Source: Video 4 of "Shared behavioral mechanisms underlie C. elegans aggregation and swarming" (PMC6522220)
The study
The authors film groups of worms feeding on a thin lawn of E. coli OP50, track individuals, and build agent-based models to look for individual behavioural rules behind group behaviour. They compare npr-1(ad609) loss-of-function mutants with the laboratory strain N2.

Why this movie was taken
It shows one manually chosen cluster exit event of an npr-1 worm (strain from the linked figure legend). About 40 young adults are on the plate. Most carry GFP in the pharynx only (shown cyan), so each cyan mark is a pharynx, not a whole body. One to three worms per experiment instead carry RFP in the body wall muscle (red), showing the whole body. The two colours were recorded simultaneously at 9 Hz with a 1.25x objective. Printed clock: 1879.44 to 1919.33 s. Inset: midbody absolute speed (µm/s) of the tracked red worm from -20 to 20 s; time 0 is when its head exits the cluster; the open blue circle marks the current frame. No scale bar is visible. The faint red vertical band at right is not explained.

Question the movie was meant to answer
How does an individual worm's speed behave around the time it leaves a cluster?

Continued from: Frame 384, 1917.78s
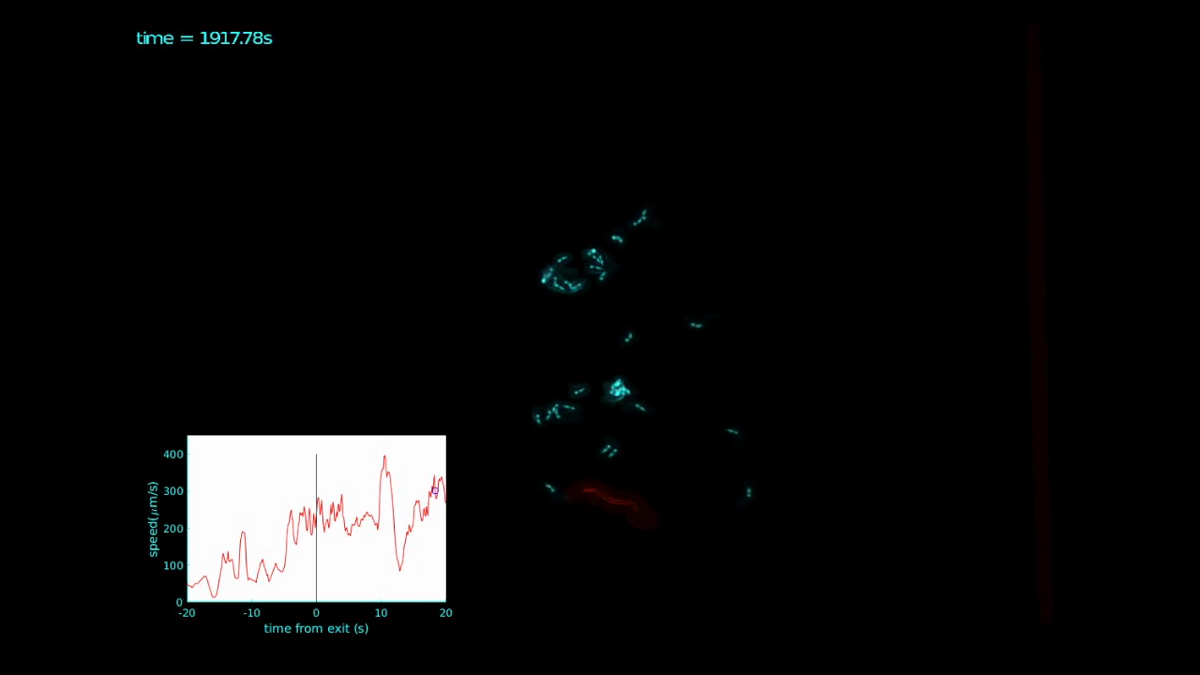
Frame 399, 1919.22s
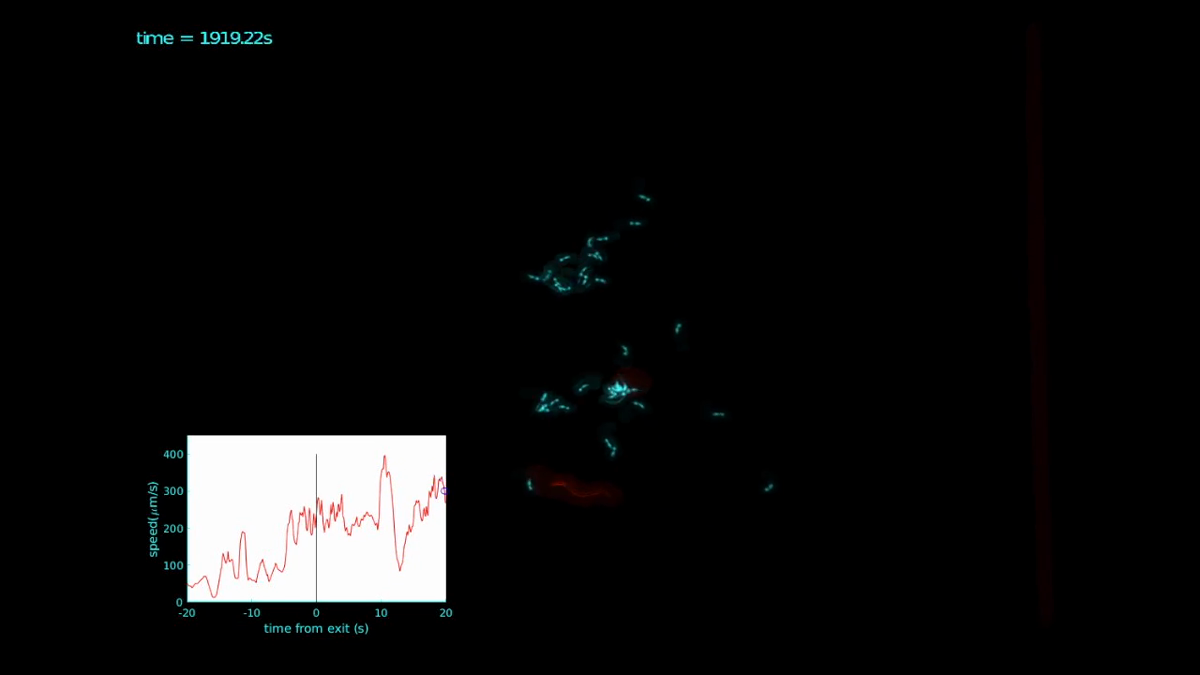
The RFP-muscle worm ends the movie still running on open lawn, advancing about half its length or slightly more with alternating bends. Midbody speed dips to about 280 µm/s, holds near 335 for roughly half a second, then eases to about 300, some six times its starting speed. This supports sustained fast forward crawling, probably a persistent locomotor state. The loner ahead keeps pace, then turns across the RFP worm's leading end as the gap closes, so new contact is likely.

Neighbours continue exchanging places. One of the three worms outside the upper cluster joins it, and its two knots reconnect; the other two separate, one heading inward. The left knot draws together, while a loner nears the central knot.

In this event the main acceleration began about 4.5 s before head exit, with neighbours still alongside. One manually chosen exit cannot establish a general rule or separate internal state from oxygen or contact cues.

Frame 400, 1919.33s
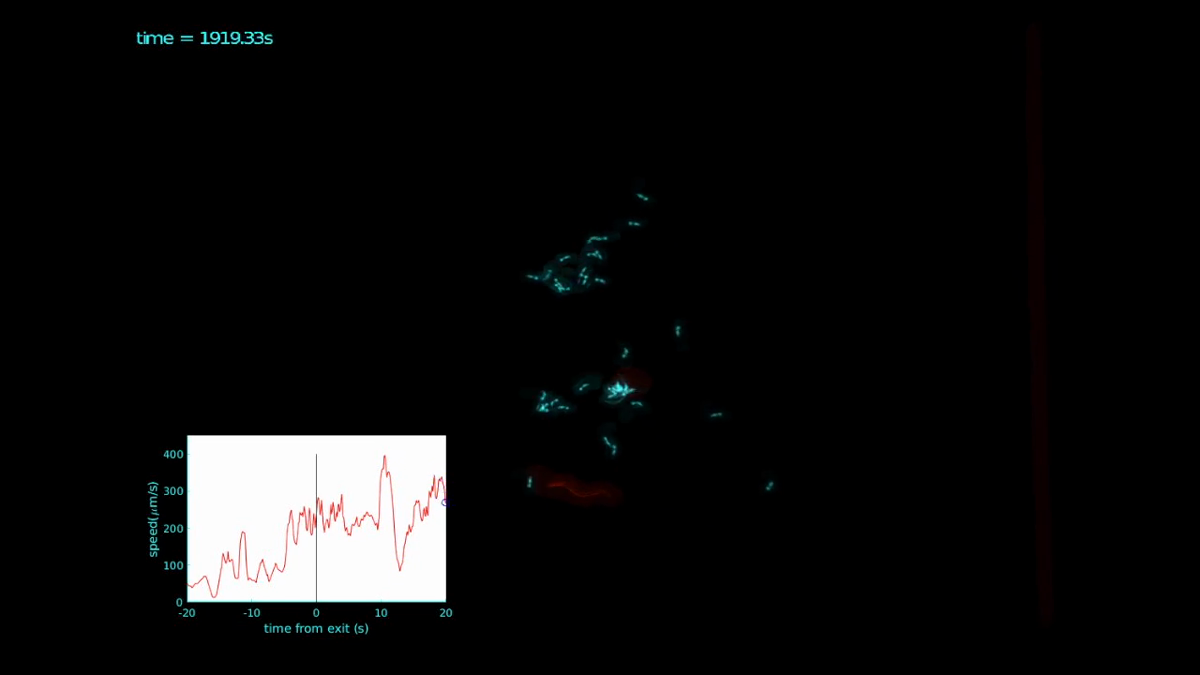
The system does not change visibly in this last interval, a single 0.11 s step. At about 300 µm/s the RFP-muscle worm would cover only some 30 µm, a few percent of an adult's length, and its alternating bends look the same.

Midbody speed eases to about 270 µm/s. A phase of the body wave or the loner lying across its leading end could explain this, but so small a dip, within the recent fluctuations, is not evidence of slowing. The worm therefore ends still in its fast state, slightly above its pre-exit peaks of about 255, and whether it meets or passes that loner stays unknown. Neighbours in both groups hold their arrangement.

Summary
Worms lacking NPR-1 feed in groups that hold together while members keep crawling, joining and leaving. Other work links this aggregation to RMG-centred sensing of oxygen, pheromone and other cues. Here, two groups persisted but rearranged repeatedly into rings, files and knots, exchanging members with a few solitary worms; one neighbour crossed directly from the lower group to the upper one (about 1892–1898 s), and a loner brushed past the lower group without staying (about 1905–1908 s).

From 1879.44 to about 1894 s, the RFP-muscle worm stayed beside neighbours' pharynges, mostly below 130 µm/s, with one burst to about 190. Around 1894.9 s it switched to sustained fast crawling, reaching about 250 µm/s while still alongside them (1896.00–1898.33 s). Its head exited near 1899.4 s, and its body was nearly free by 1903.78 s. It ran at about 180–290 µm/s until, near 1909.6 s, it reversed at up to 395 µm/s, backing over more than half its length. A turn slowed it to about 85 near 1912.5 s. It then resumed probable forward crawling, reaching about 340 µm/s, and ended near 270 at 1919.33 s, with a loner close to its leading end.

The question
This worm was slow and halting in the group, sped up about 4.5 s before its head exited, and stayed fast afterwards apart from the slow phase of its turn. The inset and the worm's contacts at 1894.89–1898.33 s show the rise before exit; 1900.22–1908.11 s show that leaving added little. The late peak at 1910.67 s was a reversal, so it should not be read as faster outward travel.

The movie answers clearly for this event, but only partly for the general question. It is one manually chosen exit, without an N2 comparison, and cannot separate internal state from oxygen, contact or mechanical release.

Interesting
1. Two neighbours beside the exiting worm advanced to the same edge, then drew back (1900.22–1903.78 s). Differences in locomotor state may decide who leaves. Moderately sure of the retreat, unsure of the cause. Test: image RMG calcium in tracked worms with the oxygen gradient clamped.

2. The earlier burst to about 190 µm/s (about 1888 s) faded without exit, whereas the later one lasted. Exit may require a sustained run, not just high speed. Sure of the speeds, tentative on the rule. Test: compare burst durations with exits across many tracks, then extend runs optogenetically in clustered worms.

3. The worm reversed and turned about 10 s after exit as a loner met its rear, and fast crawling returned within seconds. The fast state may survive a change of course. Moderately sure of persistence; contact as the trigger is a guess, and activating posterior touch neurons drives worms forward in other work (PMC8827482). Test: label heads, count reversals with and without encounters, and repeat in touch-insensitive npr-1 worms.

